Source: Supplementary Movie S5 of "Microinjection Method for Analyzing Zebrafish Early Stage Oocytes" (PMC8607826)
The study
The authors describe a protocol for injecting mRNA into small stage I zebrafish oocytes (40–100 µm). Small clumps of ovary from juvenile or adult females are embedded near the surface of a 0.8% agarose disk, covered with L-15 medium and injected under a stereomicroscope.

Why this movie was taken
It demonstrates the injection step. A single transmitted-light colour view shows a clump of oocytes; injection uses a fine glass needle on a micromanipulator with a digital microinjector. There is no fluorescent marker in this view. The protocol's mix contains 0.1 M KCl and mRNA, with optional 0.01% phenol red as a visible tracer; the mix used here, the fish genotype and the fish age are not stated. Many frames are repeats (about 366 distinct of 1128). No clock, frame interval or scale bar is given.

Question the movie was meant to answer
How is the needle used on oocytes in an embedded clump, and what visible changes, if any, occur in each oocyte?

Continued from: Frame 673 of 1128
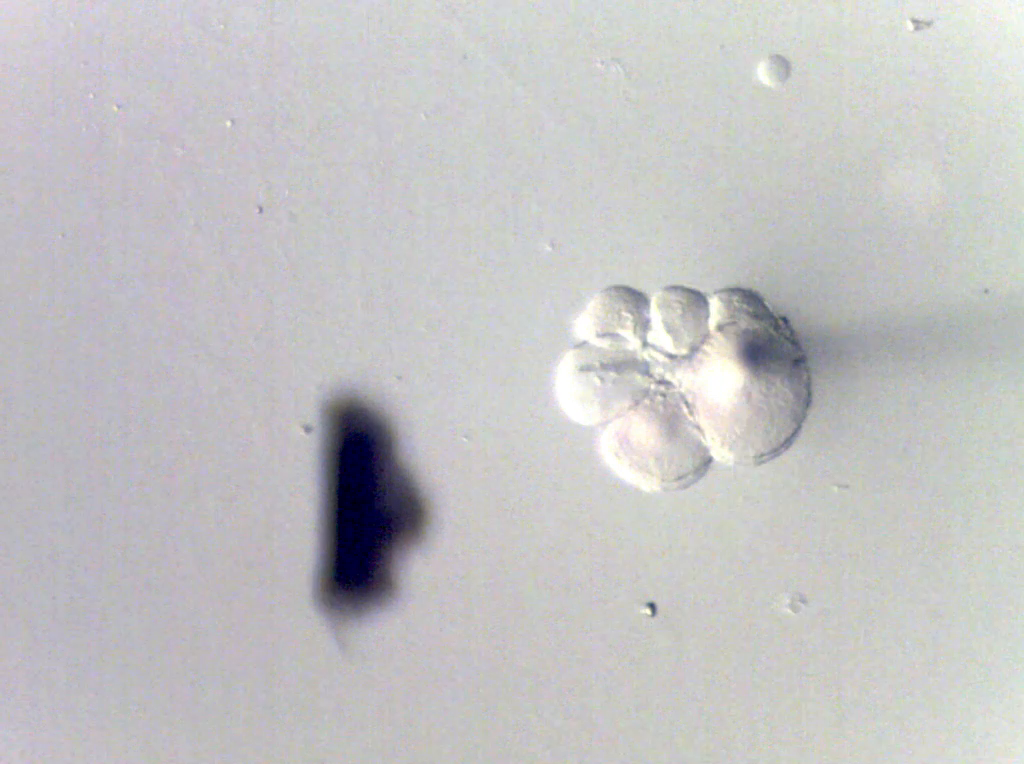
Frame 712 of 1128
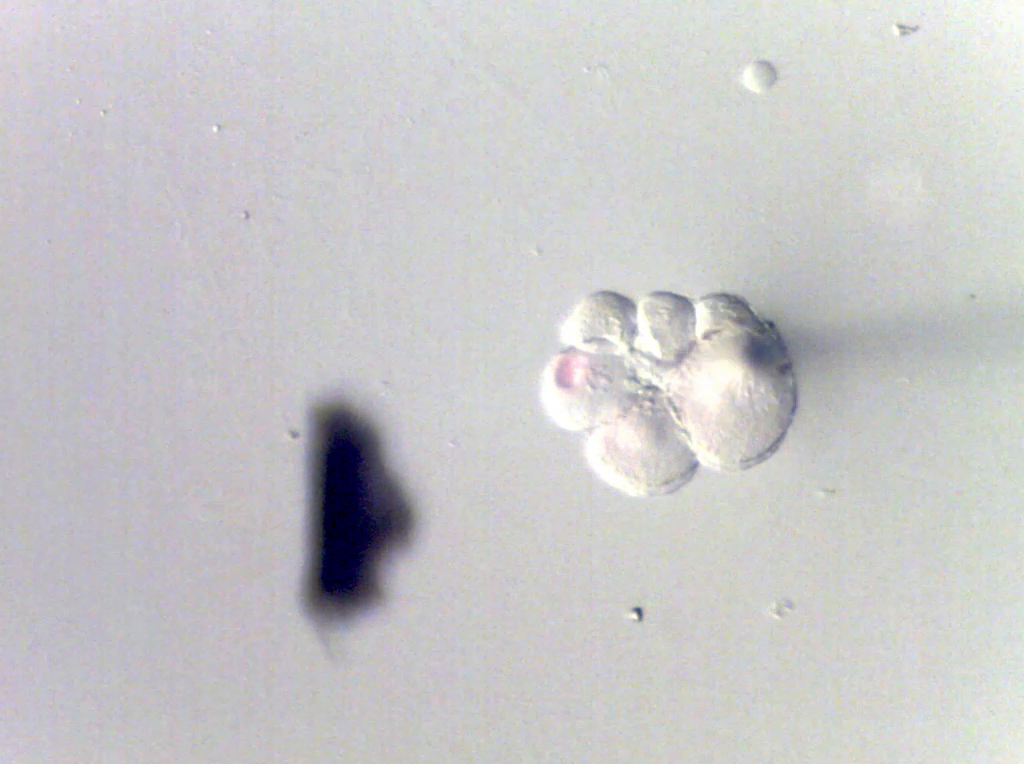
The third oocyte has now received its dose, confirming that the needle tip was inside its outline at a depth where fluid could be delivered, rather than merely resting on top. A phenol red-like pool appears abruptly at the tip, between the cell's middle and its outer rim. A second step soon follows while the shaft is still in place, and the tint summed over the cell roughly doubles, as expected if the pressure pulse was repeated or maintained. The shaft then fades from view as the needle withdraws, and the pool stays behind.

Like the first two, this pool starts compact, with a shaded and a bright flank, so dense cytoplasm probably slows its mixing, although a pocket near the membrane is still possible. Its strongest part is already somewhat paler by the end. The rim stays rounded even after the larger dose, no tint trails along the needle's path, and the granules I took for nucleoli are visible again, so the germinal vesicle shows no obvious disruption.

Both earlier oocytes remain intact and faintly tinted, and the whole clump shifts slightly with the debris as handling resumes.

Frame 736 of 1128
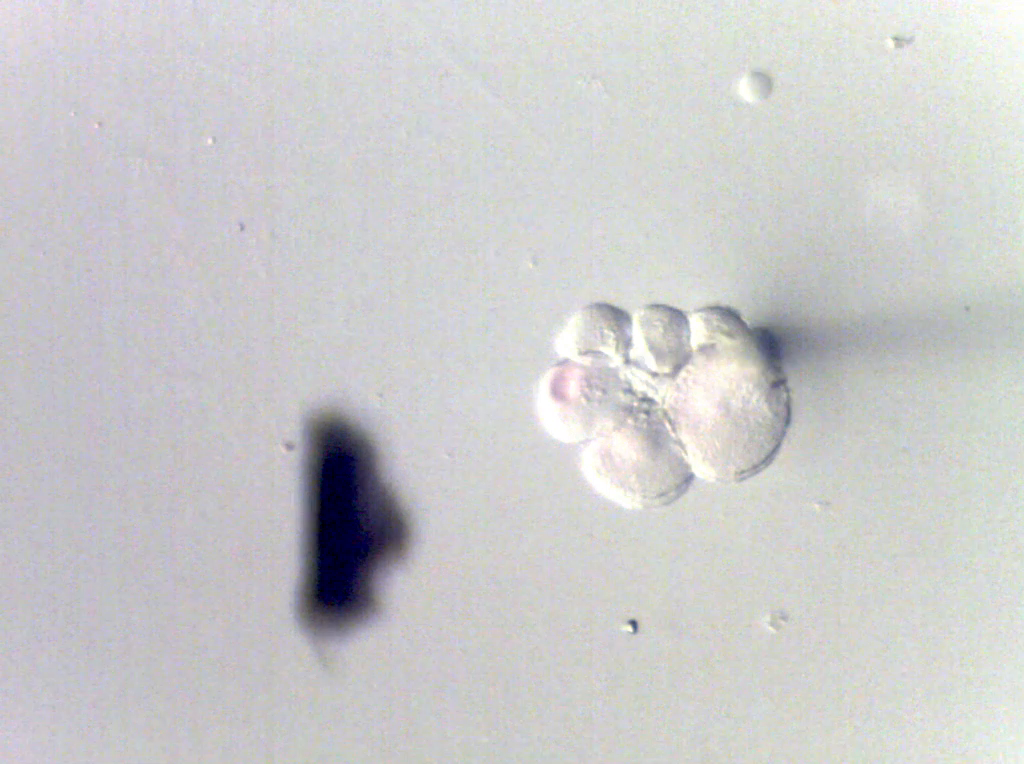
The third oocyte's dose is already beginning to mix. Its phenol red-like pool pales and its edge softens gradually while the clump is almost still and its granules stay sharp, so most of this fading is probably real rather than motion or focus. The tint stays on the side of the cell where it was delivered, as expected if dense cytoplasm slows the small dye, although a local pocket is not excluded. The same early fading in three cells makes it a repeatable response. No tint escapes into the medium or the neighbours, and the rim stays round, so the new puncture has probably closed.

The first oocyte's bright patch disappears as the needle's shadow draws back to the cell's rim, so that patch came mainly from the glass. Beneath it, the cytoplasm is evenly granular and faintly tinted, with no lasting sign of damage from the needle's repeated passes. The clump shifts slightly with the debris at the end, and no fourth injection begins.

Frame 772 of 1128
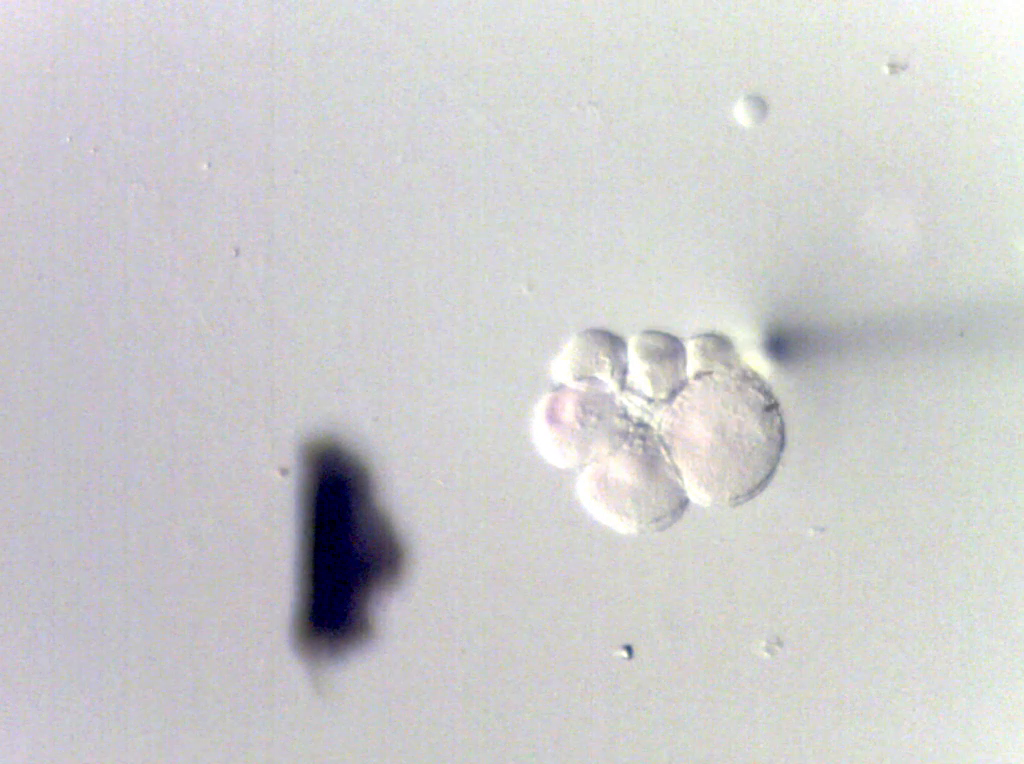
The third oocyte is holding its dose, and its phenol red-like pool is mixing only slowly. The pool pales slightly and its edge softens a little while the clump stays almost still. It remains between the granules and the outer rim, which fits dense cytoplasm slowing the dye but still leaves a local pocket possible. The change is smaller than in the previous interval, so this is weak added support for mixing, and it says nothing about the mRNA's spread.

The oocytes then shift together with the debris as the operator moves the disk. The third cell keeps its round rim and contacts, so its recent puncture tolerates handling as the first two did. The largest and second oocytes remain faintly tinted and intact.

The three small oocytes are still untinted. The blurred needle now lies just outside the junction of the largest oocyte and its small neighbour, because the clump moved away from it. It dents neither rim, so no fourth injection has begun.

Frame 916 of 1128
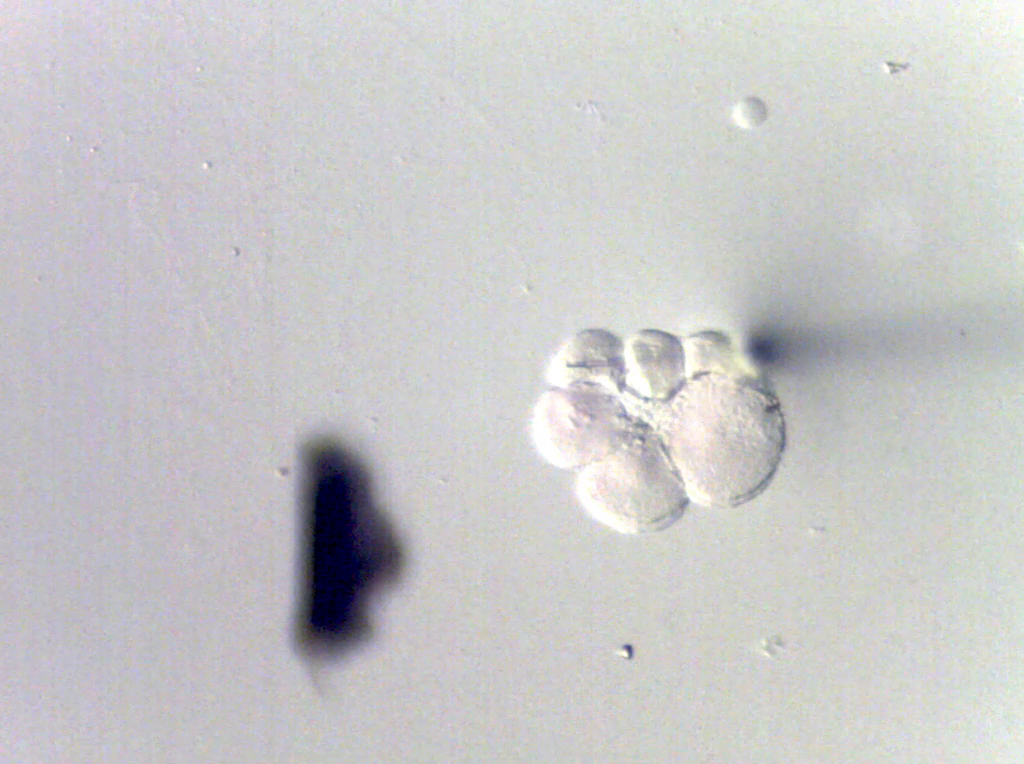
A fourth oocyte, the small one beside the third oocyte and farthest from the needle's base, has been deeply dimpled and then apparently pierced, but not yet dosed. A fine, sharp shaft appears across it midway through the interval. As the tip pushes on, a dark pucker forms there, folds radiate from it toward the cell's border, and the side facing the third oocyte is pressed outward until the gap between them closes. The elastic covering and membrane are thus carrying the load without breaking. The tip then springs forward past the pucker in one step, the fold fades and the gap begins to reopen, which strongly suggests that they gave way and recoiled. The pucker stays on the shaft near the cell's middle, so it probably marks entry through the upper face. Until a phenol red-like pool forms, a tip that slipped beneath the covering only is still possible.

The needle's thicker part remains blurred beyond the opposite end of the row, so it probably slants over the two intervening small oocytes, although grazing their coverings cannot be excluded.

The third oocyte's pool has lost its compact outline, leaving a broader, fainter tint. Its strongest part fades more than the tint summed over the cell, which favours slow mixing over a lasting pocket, though some dye loss remains possible. All three dosed oocytes stay rounded, with no visible leakage.

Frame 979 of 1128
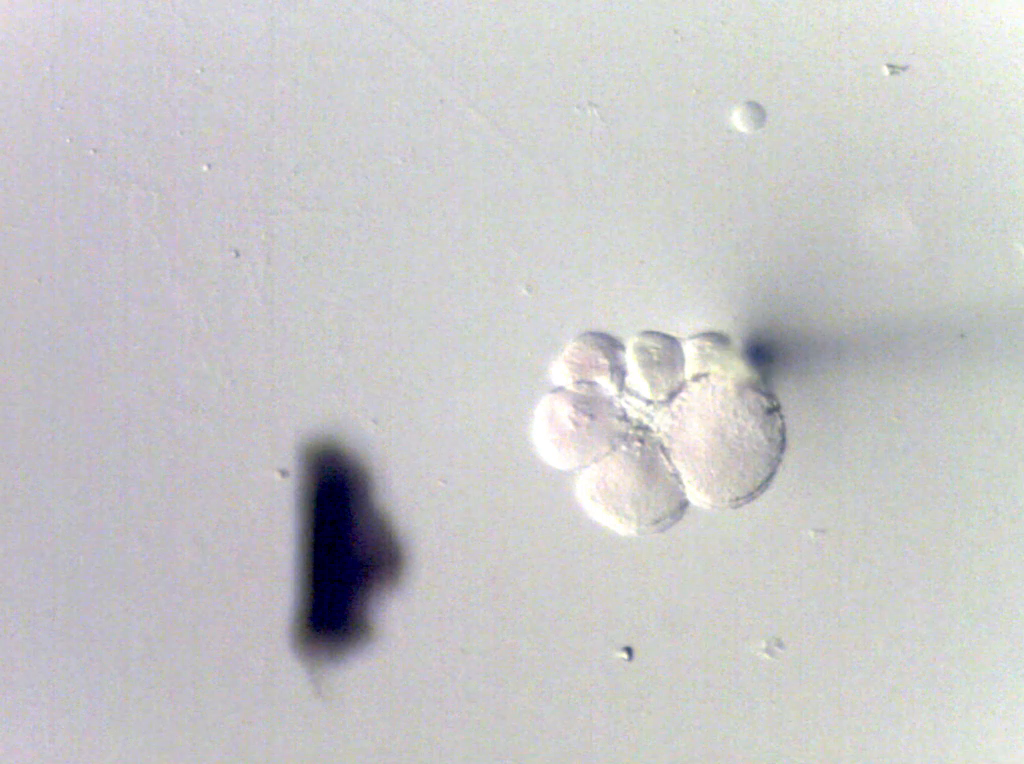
The fourth oocyte has now received its dose, which supports the earlier sign that the needle had broken through its surface. The tip first draws back toward the cell's middle and the side that had been pressed against the third oocyte continues to recover its shape. A phenol red-like streak then appears abruptly where the shaft lay, about midway through the interval. The shaft fades from view as the needle withdraws, and the tint stays behind.

This dose spreads differently from the first three: it never forms a sharply bounded drop, and within the interval its strongest part loses almost half its tint while the colour reaches across much of the cell. The cell's small size probably explains this, because the dye has less cytoplasm to cross, although a different dose, tip depth or a spread beneath the coverings could contribute. The tint stops at the cell's outline, and the two small oocytes under the needle's path remain untinted, so they were probably not injected in passing.

The dose should be a larger fraction of this cell's volume, yet its rim neither swells visibly nor collapses. The three earlier oocytes remain rounded and faintly tinted.

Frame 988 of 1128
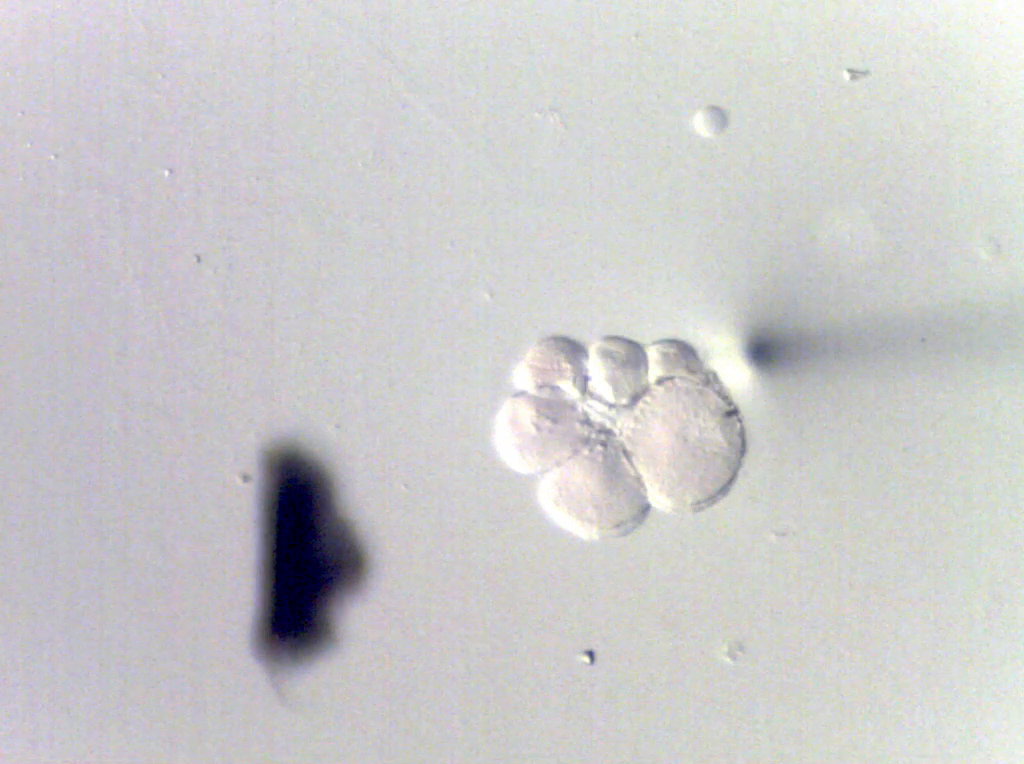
The fourth oocyte keeps its dose through its first handling after the needle left, and no new injection occurs. All six cells slide with the surrounding debris past a stationary needle, quickly at first, then settle with the same contacts and rounded rims. Even this small cell, where the puncture and dose are probably large relative to its size, neither collapses nor leaks visibly.

Its phenol red-like tint still reaches across much of the cell and stops at its outline. It does not clearly pale further, though the interval is short and motion blur intervenes. The three earlier oocytes remain faintly tinted and intact.

The move also carries the small oocyte nearest the needle out from under the glare of the glass. Its rim is smooth and it shows no obvious tint, which strengthens the view that the needle passed over it without dosing it. The blurred needle now lies just outside the clump, touching no cell in focus.

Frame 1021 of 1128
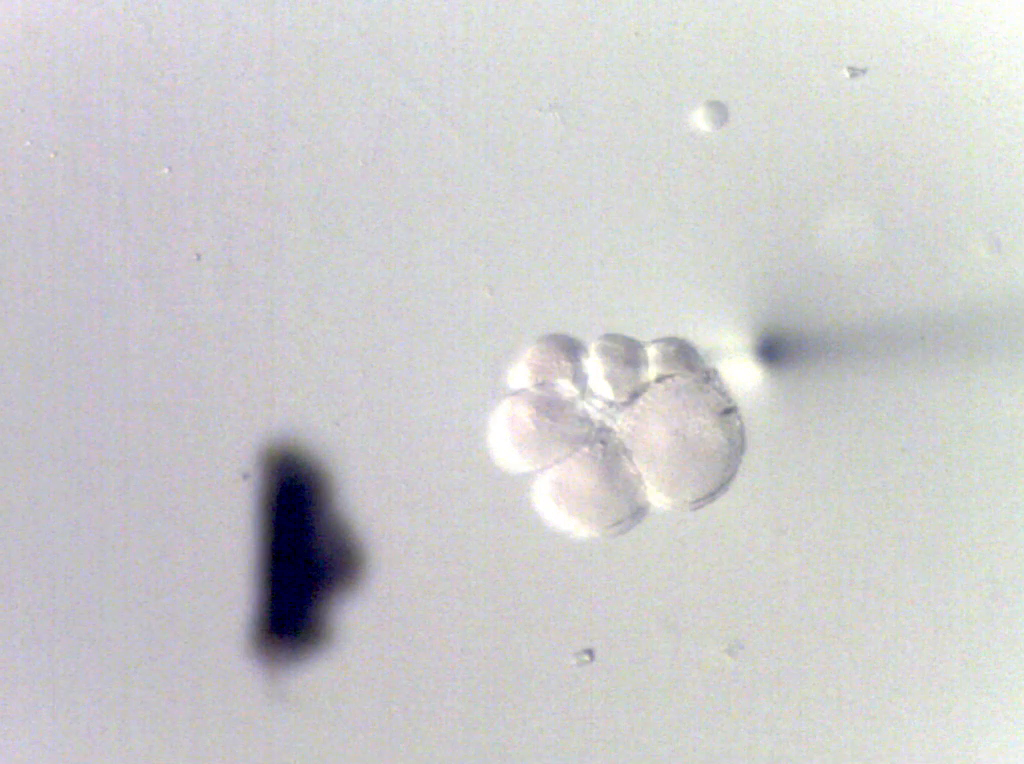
The six oocytes do not visibly change, and no new injection begins. The fourth oocyte's phenol red-like tint still reaches across much of the cell and stops at its outline, while the three earlier doses remain faint. All four punctured cells keep rounded rims, with no visible leakage. This continues to favour closed punctures, but many frames here are nearly identical and may be repeats, so the stillness adds little evidence about how long the cells stay intact.

Near the end, the operator refocuses. The oocyte edges and nearby debris soften together and shift slightly, so the brighter, smoother look of the cells and the fainter granules in the third oocyte are optical, not swelling, clearing or loss of the presumed germinal vesicle. Any slight paling of the dye at that point cannot be read as mixing. The two small oocytes nearest the needle still show no clear tint, and the blurred needle remains outside the clump.

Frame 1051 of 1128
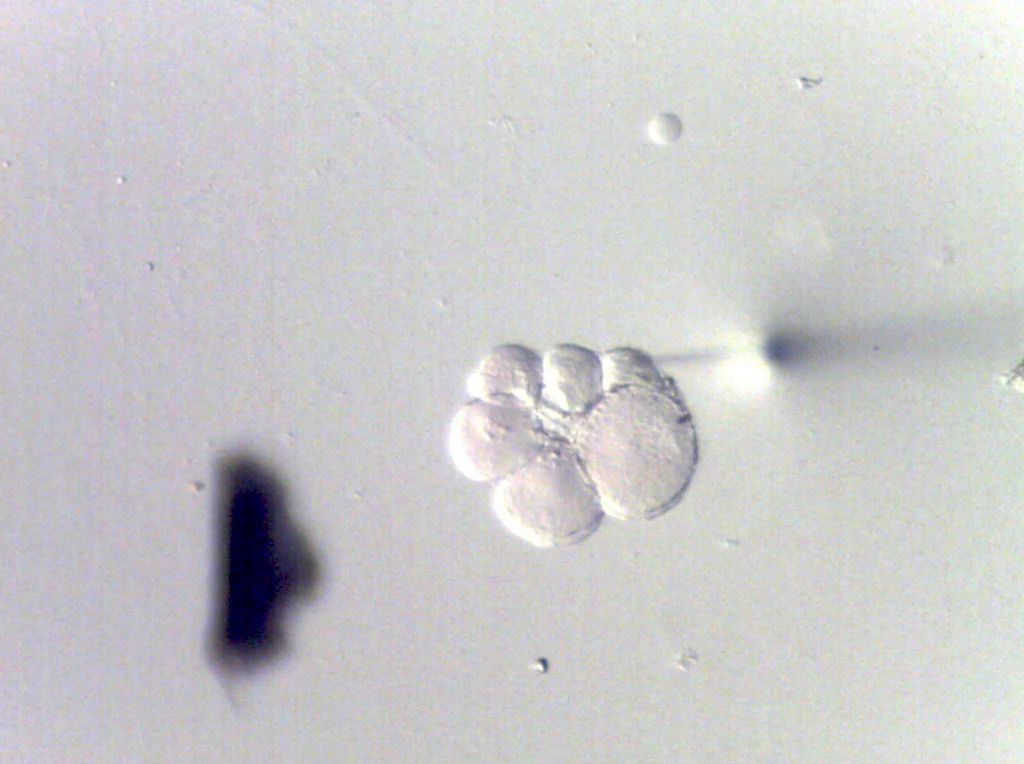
The four dosed oocytes remain intact, and the small oocyte nearest the needle's base is probably the next target, though it has not been injected. The clump first slides with the debris as the operator moves the disk and refocuses, then stays still. The needle's fine shaft, hidden earlier by blur and glare, now reaches this small cell's outer rim. It remains softer than the cell edges and cannot be followed inside, so the tip may be touching the follicle covering or lying just above it. The rim shows no dent, and no new phenol red-like pool appears.

The third oocyte's granules return with focus, which confirms that their fading was optical and that the presumed germinal vesicle has not visibly broken down. The fourth oocyte's tint still fills much of the cell and stops at its outline, with no clear further spread. The middle small oocyte looks untinted beside it, so dye is not visibly passing between these neighbours.

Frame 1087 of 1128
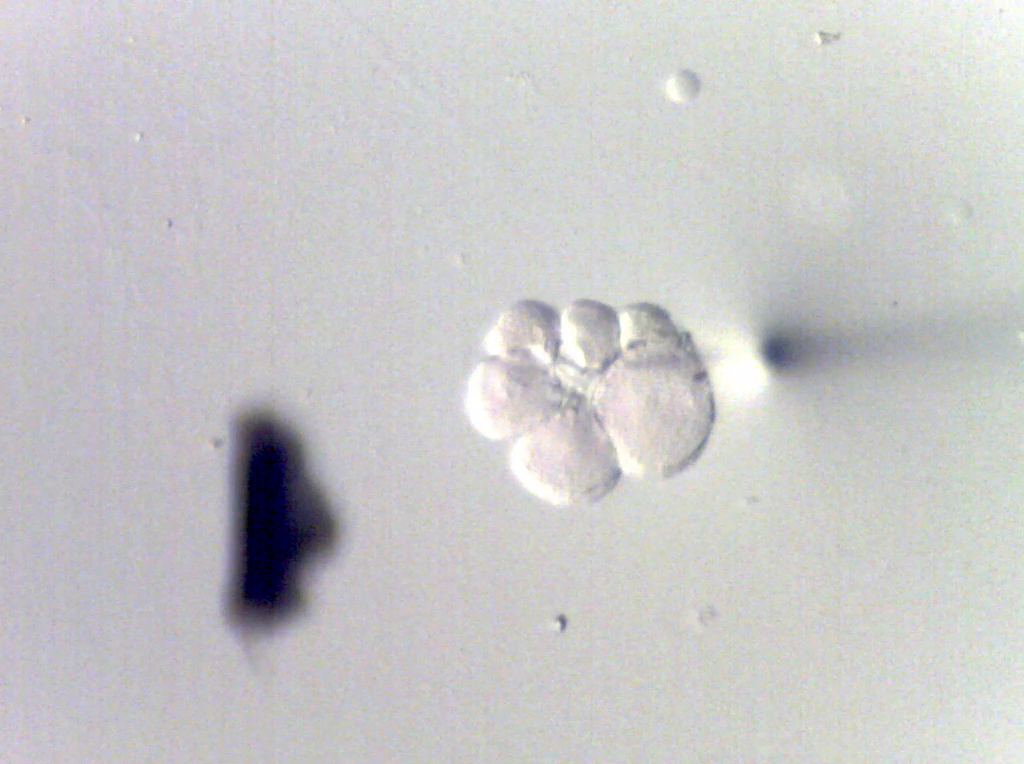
The oocytes do not take up another dose here, and all four injected cells come through another repositioning and refocus intact. The six cells slide with the debris past the stationary needle, then sharpen with the same contacts and rounded rims. The small oocyte nearest the needle's base neither drags nor dents as it moves away from the shaft, so the needle was probably lying above it. My suggestion that the tip might be touching its covering is weakened, as is its status as the next target.

The shaft shows most clearly while the cells are blurred, then fades to a faint band across the largest oocyte, just beside its small neighbour, once they sharpen. It therefore probably lies outside their focal plane and has not re-entered the largest cell. No fresh phenol red-like pool appears. The earlier doses remain faint, with no visible leakage, which continues to favour closed punctures; focus changes prevent any firm reading of further mixing.

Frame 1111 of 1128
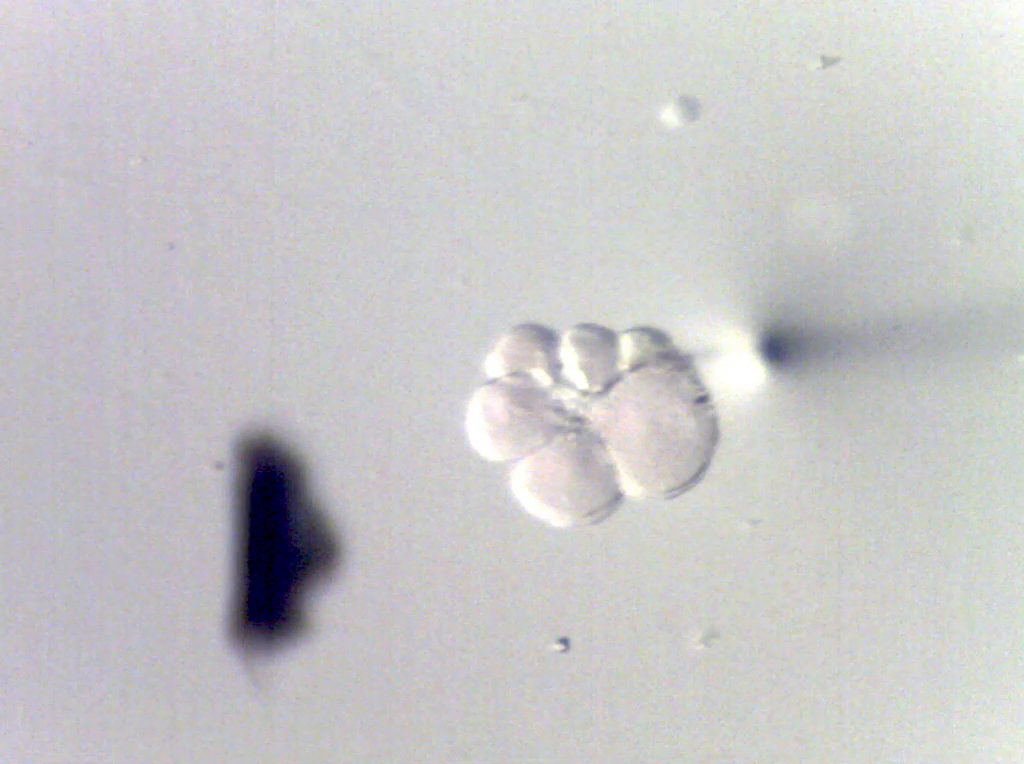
The six oocytes take up no new dose, but the small one nearest the needle's base has been brought back into line with the shaft, so I dismissed it as the next target too readily. The clump slides with the debris past the nearly stationary needle, and the fine shaft again reaches this cell's outer rim. A further small shift carries the cell farther under the glass, so that a dark bar in line with the shaft now overlaps its outer part. The bar is plainest while the cell edges are soft, the rim is not dented and no phenol red-like pool appears, so the needle is probably still above the follicle covering.

All four injected oocytes keep their rounded rims and contacts through this shift and refocus, with no visible leakage. Their faint, even tint and the third oocyte's fainter granules arrive with softened edges in all the cells, so they cannot be read as further mixing or as a change in the presumed germinal vesicle. The stability again favours closed punctures, though it cannot show later survival or translation of any mRNA.

